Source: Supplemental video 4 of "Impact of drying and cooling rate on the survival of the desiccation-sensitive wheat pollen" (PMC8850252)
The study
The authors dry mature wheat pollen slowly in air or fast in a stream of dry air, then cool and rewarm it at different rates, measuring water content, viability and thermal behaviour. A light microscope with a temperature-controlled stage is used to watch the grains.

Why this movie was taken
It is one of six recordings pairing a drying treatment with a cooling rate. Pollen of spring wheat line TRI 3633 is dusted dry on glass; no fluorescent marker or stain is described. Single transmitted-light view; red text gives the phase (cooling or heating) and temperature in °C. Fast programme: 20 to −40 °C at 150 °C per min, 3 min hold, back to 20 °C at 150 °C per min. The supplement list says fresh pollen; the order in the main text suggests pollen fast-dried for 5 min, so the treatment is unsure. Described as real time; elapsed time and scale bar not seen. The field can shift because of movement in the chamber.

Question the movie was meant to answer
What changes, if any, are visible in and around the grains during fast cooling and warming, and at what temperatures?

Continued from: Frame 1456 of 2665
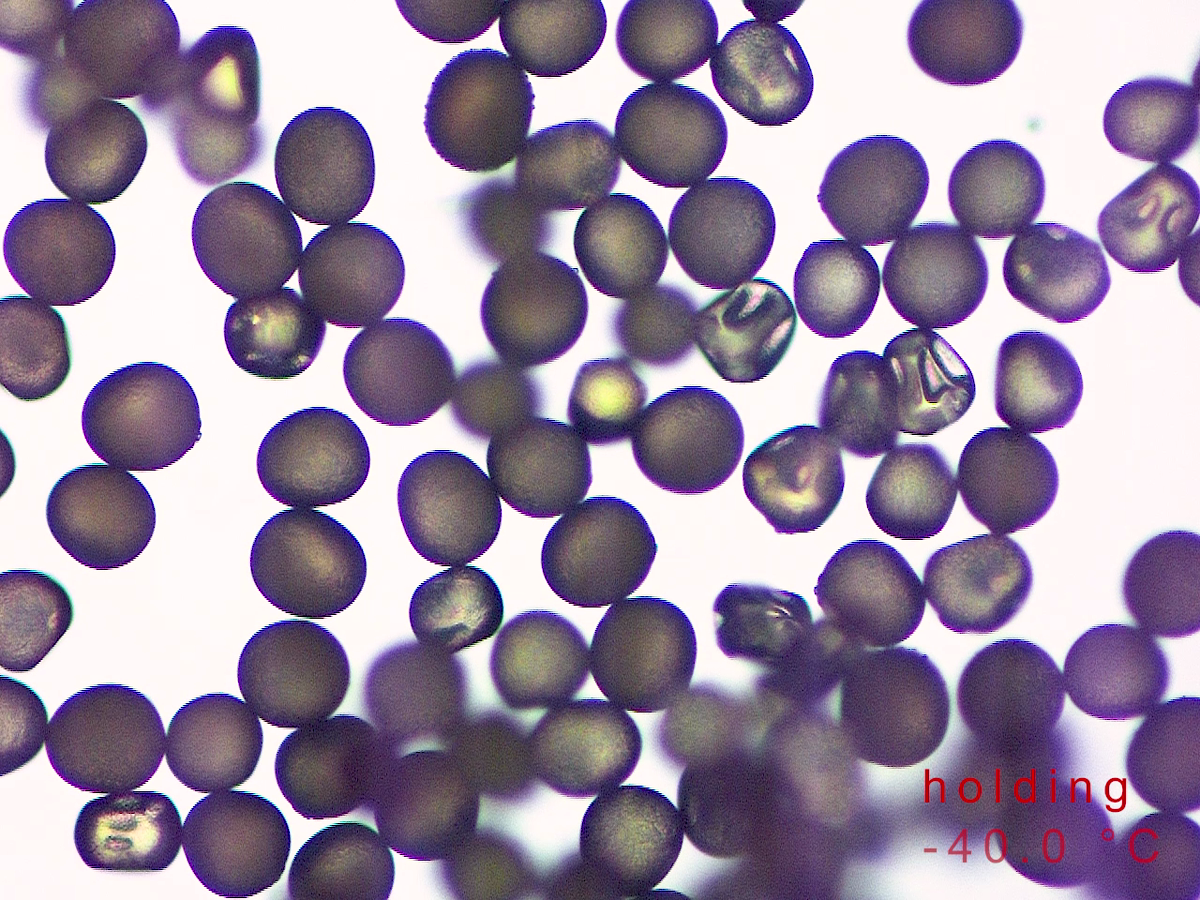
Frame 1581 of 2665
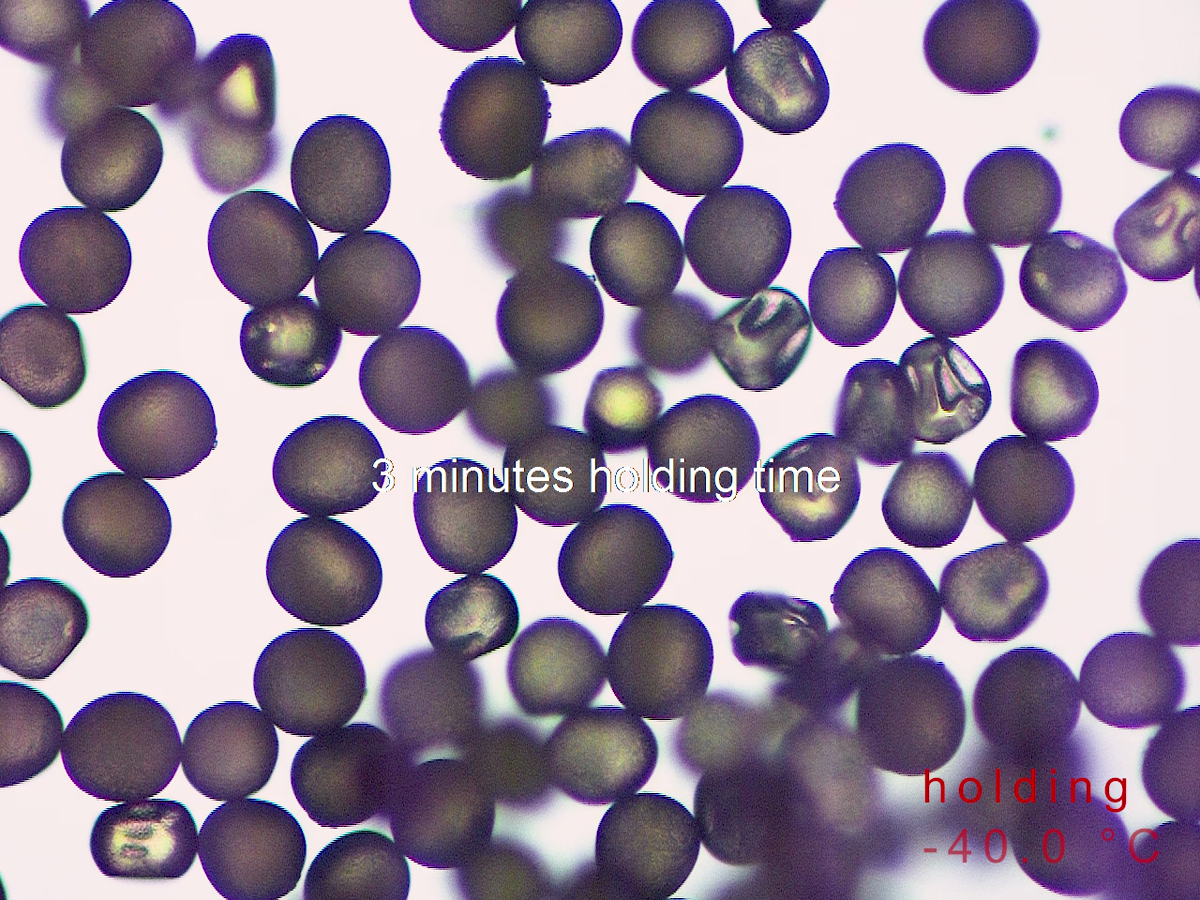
The wave of freezing slows but has not ended: one more small plump grain turns dull early in this stretch, and two further plump grains, far apart, turn dull in its last picture. Their darkening exceeds the dimming that arrives with the caption, because neighbouring pale grains and glass dim much less, so these are probably new freezing events. Grains already frozen stay dull at −40 °C without clearing, swelling or splitting. Ice this cold cannot melt, and the sugar-rich liquid left between crystals is probably too viscous for much further growth or rearrangement.

Folded grains keep their creases and brightness, consistent with little freezable water. The serrated fringe persists on the early-frozen grain and may be slightly coarser. At −40 °C ice has a very low vapour pressure, so frost growth and water loss through the wall should be slow.

The thinning sequence is what chance nucleation would give as the wetter grains are used up and the drier or nucleator-poor ones remain. The "3 minutes holding time" caption suggests that part of the hold is cut out, so later freezing will go untimed.

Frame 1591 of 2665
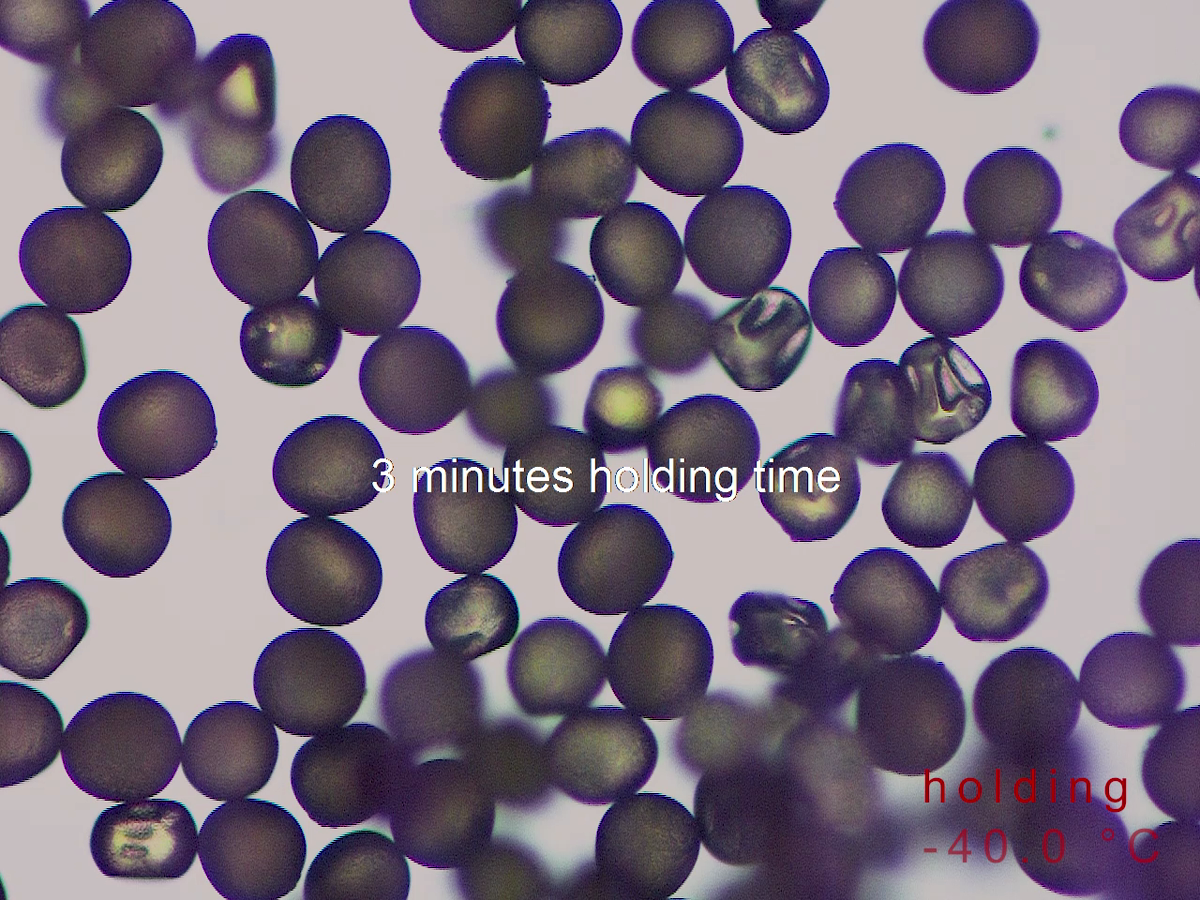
This stretch cannot show whether any pollen grain freezes, because the video holds a single camera picture at −40 °C while it fades; the even darkening of grains and glass is not ice.

The held picture still records the state of the population. Most plump grains are dull, as expected if they contain ice, including the two that have only just turned. Folded grains keep their creases and bright patches, and the early-frozen grain carries its serrated fringe. The few paler plump grains could be supercooled, drier or holding finer ice.

The fade suggests that the picture is about to skip through the rest of the hold. Any grain that looks different afterwards could have frozen unseen, so its timing would be unknown, but this sorting into dull and paler grains gives the reference.

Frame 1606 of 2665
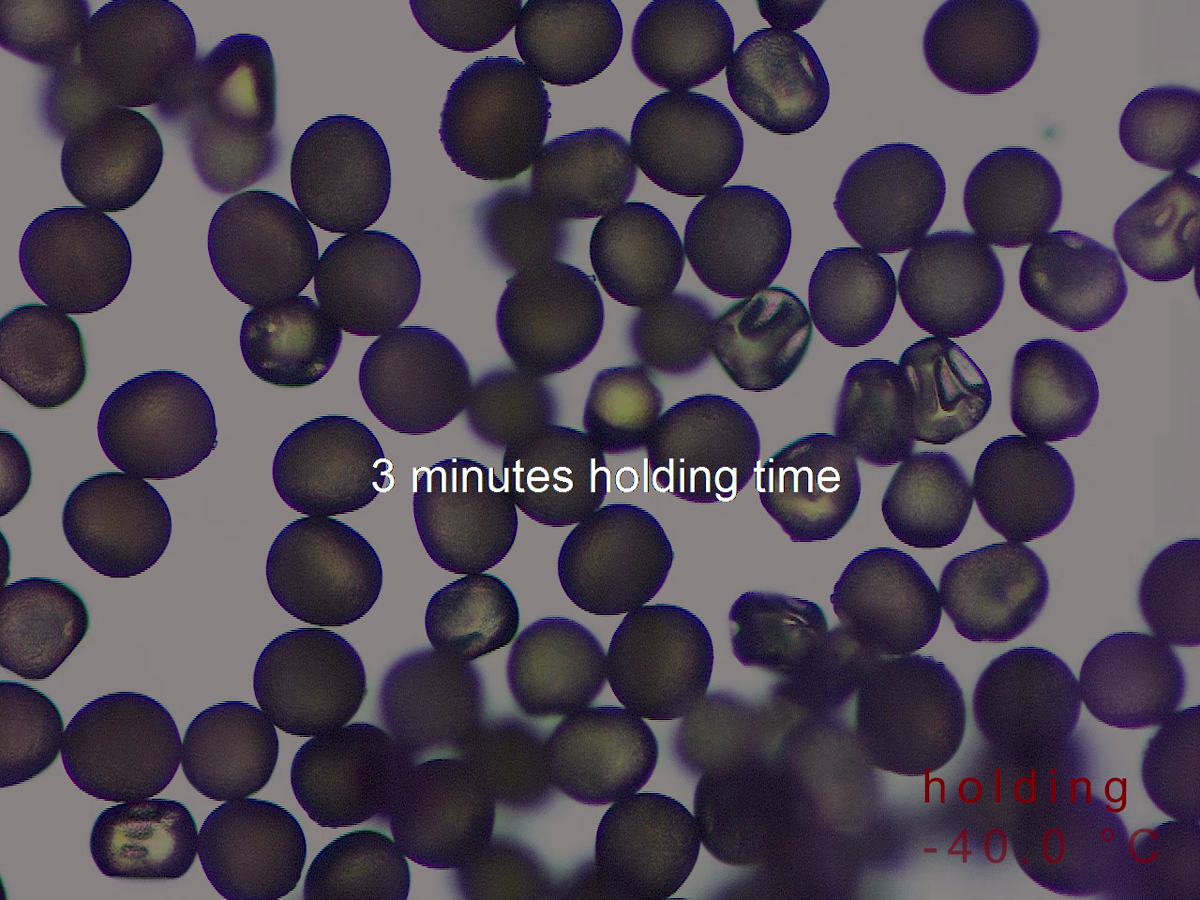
The pollen grains still cannot be followed: the same camera picture at −40 °C is simply faded further, so neither the unchanged grains nor the unchanged frost says anything about stability.

What the picture preserves is a mixed population. Grains that look frozen have unbroken, smooth walls, paler plump grains keep their lighter centres relative to their neighbours, and folded grains keep every crease. A serrated fringe rings the early-frozen grain, and another plump grain has a tiny bump at its edge. Inside the frozen grains, ice and the concentrated sap between its crystals are probably almost static, with any membrane damage hidden by the wall, but that is expectation and not observation here. Whether the remaining pale grains freeze later in the hold has to be judged from later pictures.

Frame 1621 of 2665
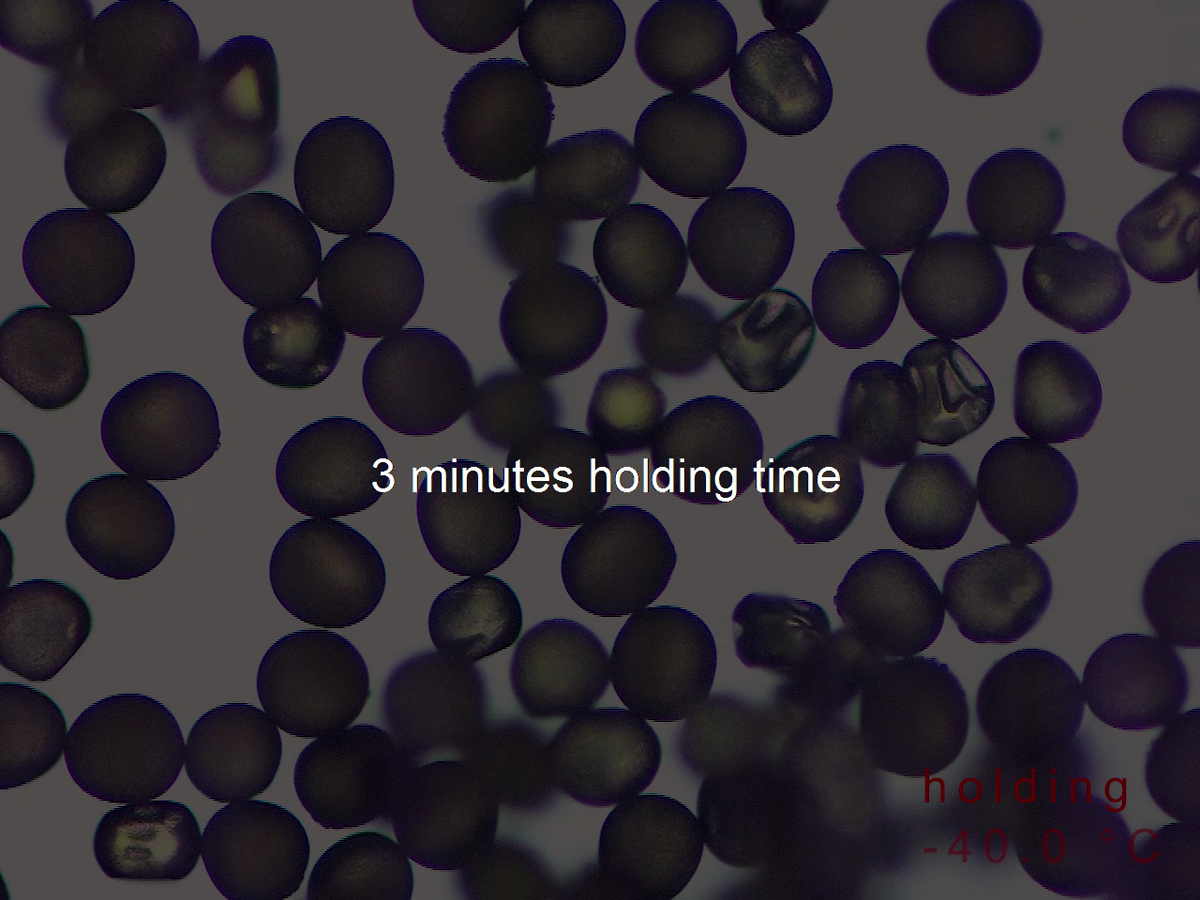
The pollen grains show no further freezing or change of shape at −40 °C. Grains and empty glass keep dimming together in the video's fade, so the darkness now carries no information about ice. Relative to the glass, grains that look frozen stay uniformly dull, the few paler plump ones keep their lighter centres, and folded grains keep their creases and bright patches; all share the same small drift.

The serrated fringe and the small bump on another plump grain's wall also persist unchanged, so neither frost growth nor ice loss is detectable over so short a stretch. The stillness fits grains in which ice has already taken up most of the water it can at this temperature, leaving a very viscous sap between crystals. A grain still supercooled could nevertheless freeze later, and the fading picture is becoming too dark to reveal a subtle event.

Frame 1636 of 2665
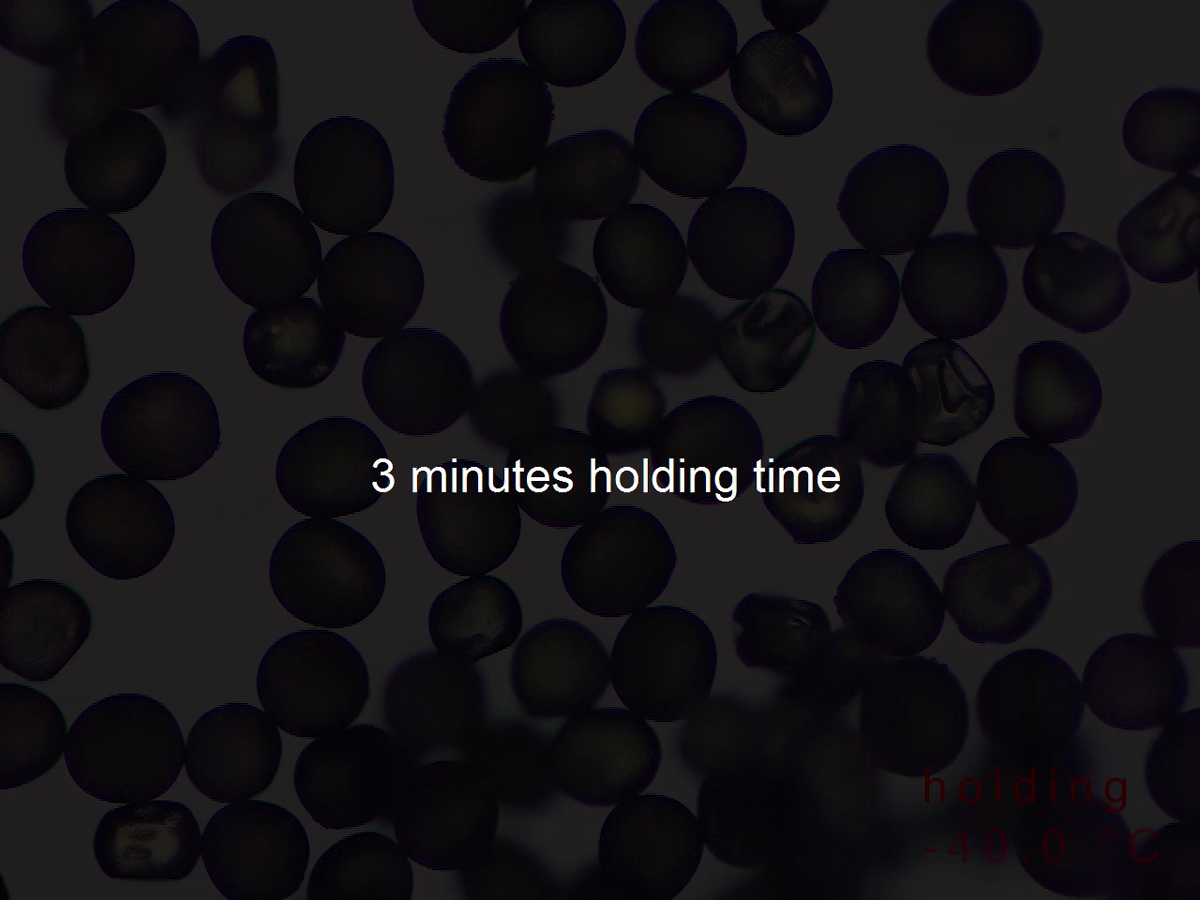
No pollen grain can be seen to change or stay the same here, because one camera picture at −40 °C is being faded almost to black; a grain freezing now would not appear at all. Outlines are still readable: the plump grains that look frozen have unbroken walls, folded grains keep their creases, and the serrated fringe and the small bump on another grain's wall are still recognisable.

The state carried into the probable cut is therefore a mixed population, with ice likely in most plump grains and little sign of it in the folded ones. Over the unseen part of the hold, any pale grain that is still supercooled would have more time to nucleate, and frost could slowly grow or shrink on walls. Neither can be followed here, so the next clear view can show only the net result of that wait, not when each grain changed.

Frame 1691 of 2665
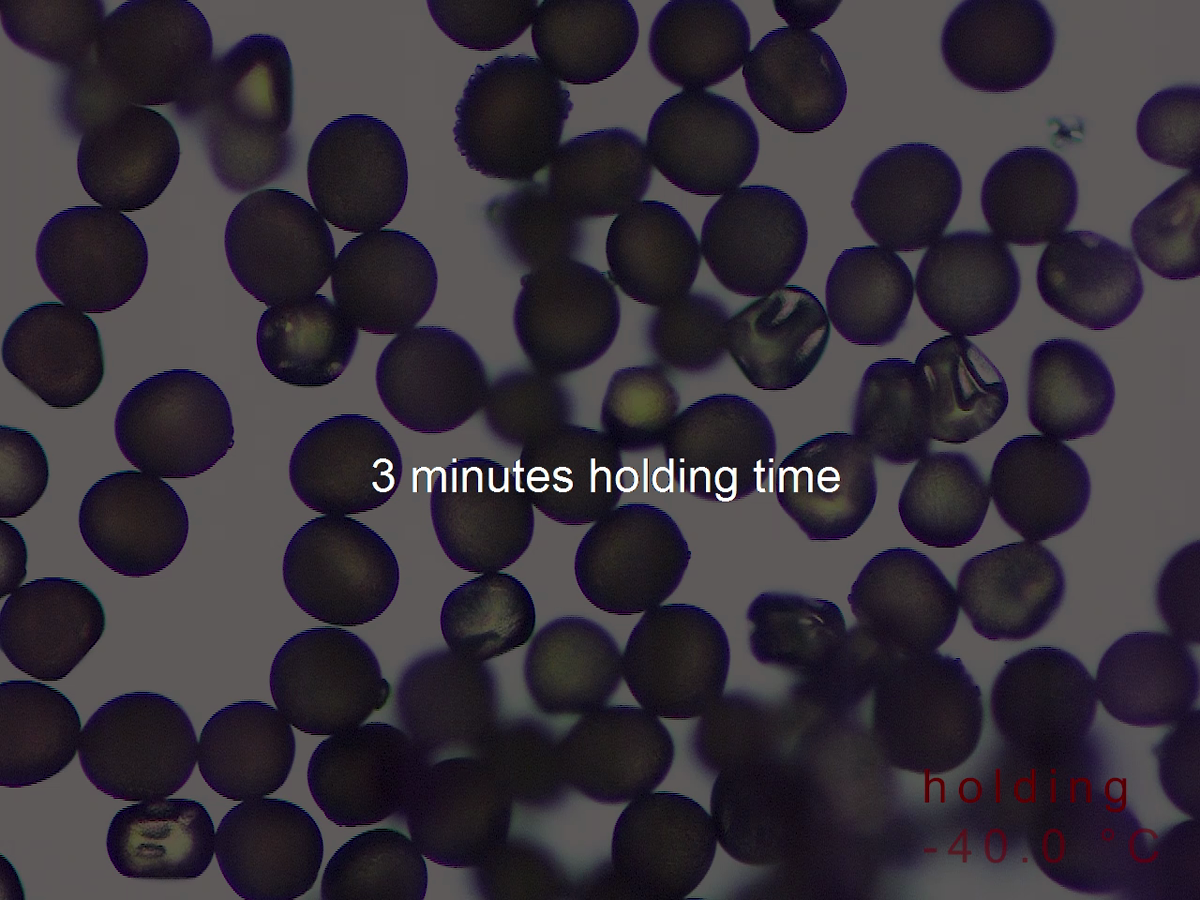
Frost has grown outside the pollen grains during the hidden part of the hold at −40 °C. As the view returns, the early-frozen grain's serrated fringe has become distinct beads, several other plump grains carry clearer small bumps on their walls, and a crystal cluster lies on the glass where only a faint speck was visible. Water vapour probably deposited on the few existing crystals, fed by chamber moisture, by water escaping from grains, or both. Supercooled grains would be a plausible source because their vapour pressure is higher than that of ice at the same temperature, but no grain has visibly shrunk.

Freezing also continued unseen. At least two grains that were still pale before the cut are now dull: a mottled, dented grain and a plump one at the edge of the piled grains. Several small plump grains that were already part-dulled have darkened further, so their ice may have gone on growing. A few plump grains and the sharply creased ones still pass light, making low freezable water more plausible for them, though persistent supercooling remains possible. Most other plump grains stay dull and unbroken.

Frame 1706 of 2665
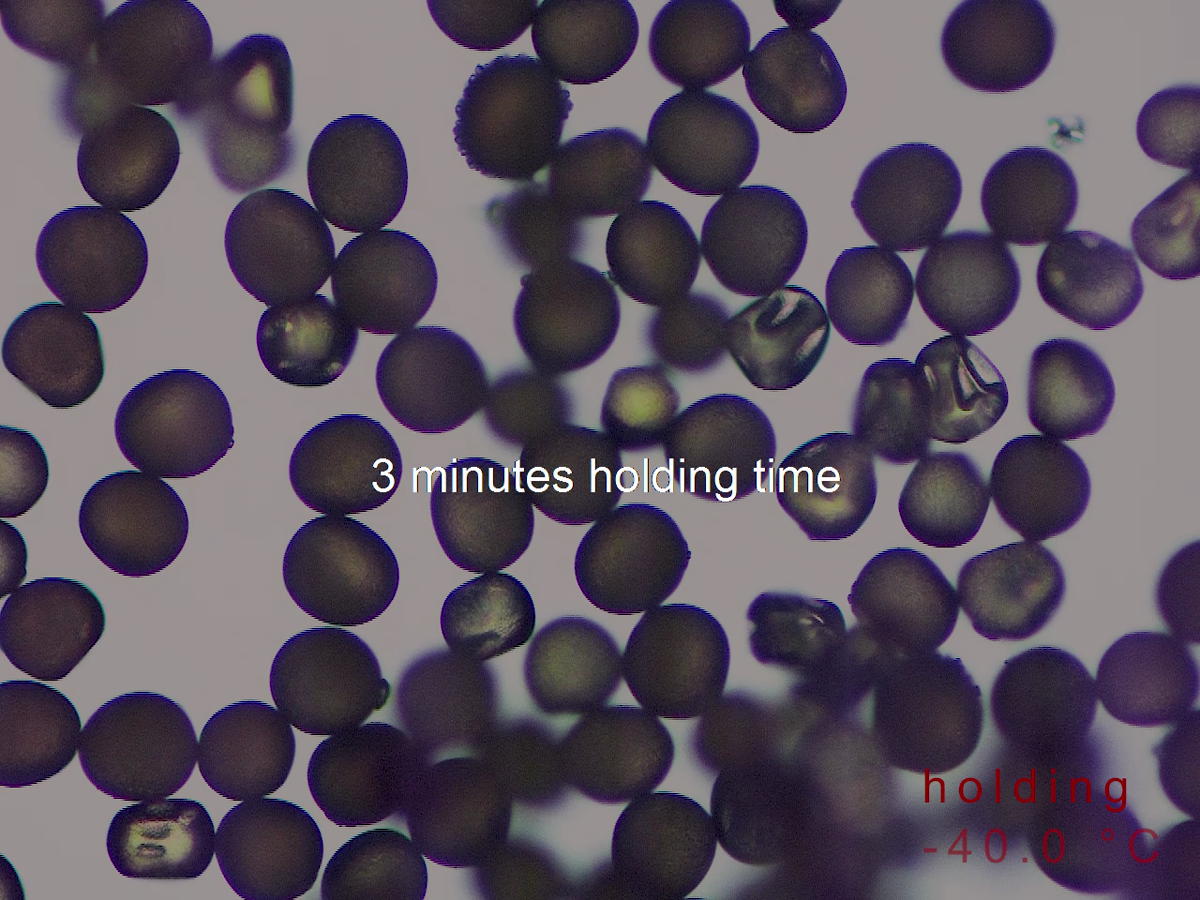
No change in the pollen grains can be read here: the video brightens a single camera picture at −40 °C, so the lighter look is not ice melting or clearing, and the unchanged frost is not evidence that it stopped growing. The better view does confirm the state left by the hidden hold: most plump grains are full, dull and unbroken, as expected if they contain ice, while the sharply creased grains and a few paler plump ones still transmit light through their centres.

The frost beads ring one grain but form only small, local bumps on several others, which suggests that frost starts at few sites on a wall. A single bump might mark vapour escaping at the pore, but the pore cannot be identified, and a chance nucleation site would look the same. Sealed-in ice and outside frost can now be followed separately once warming begins.

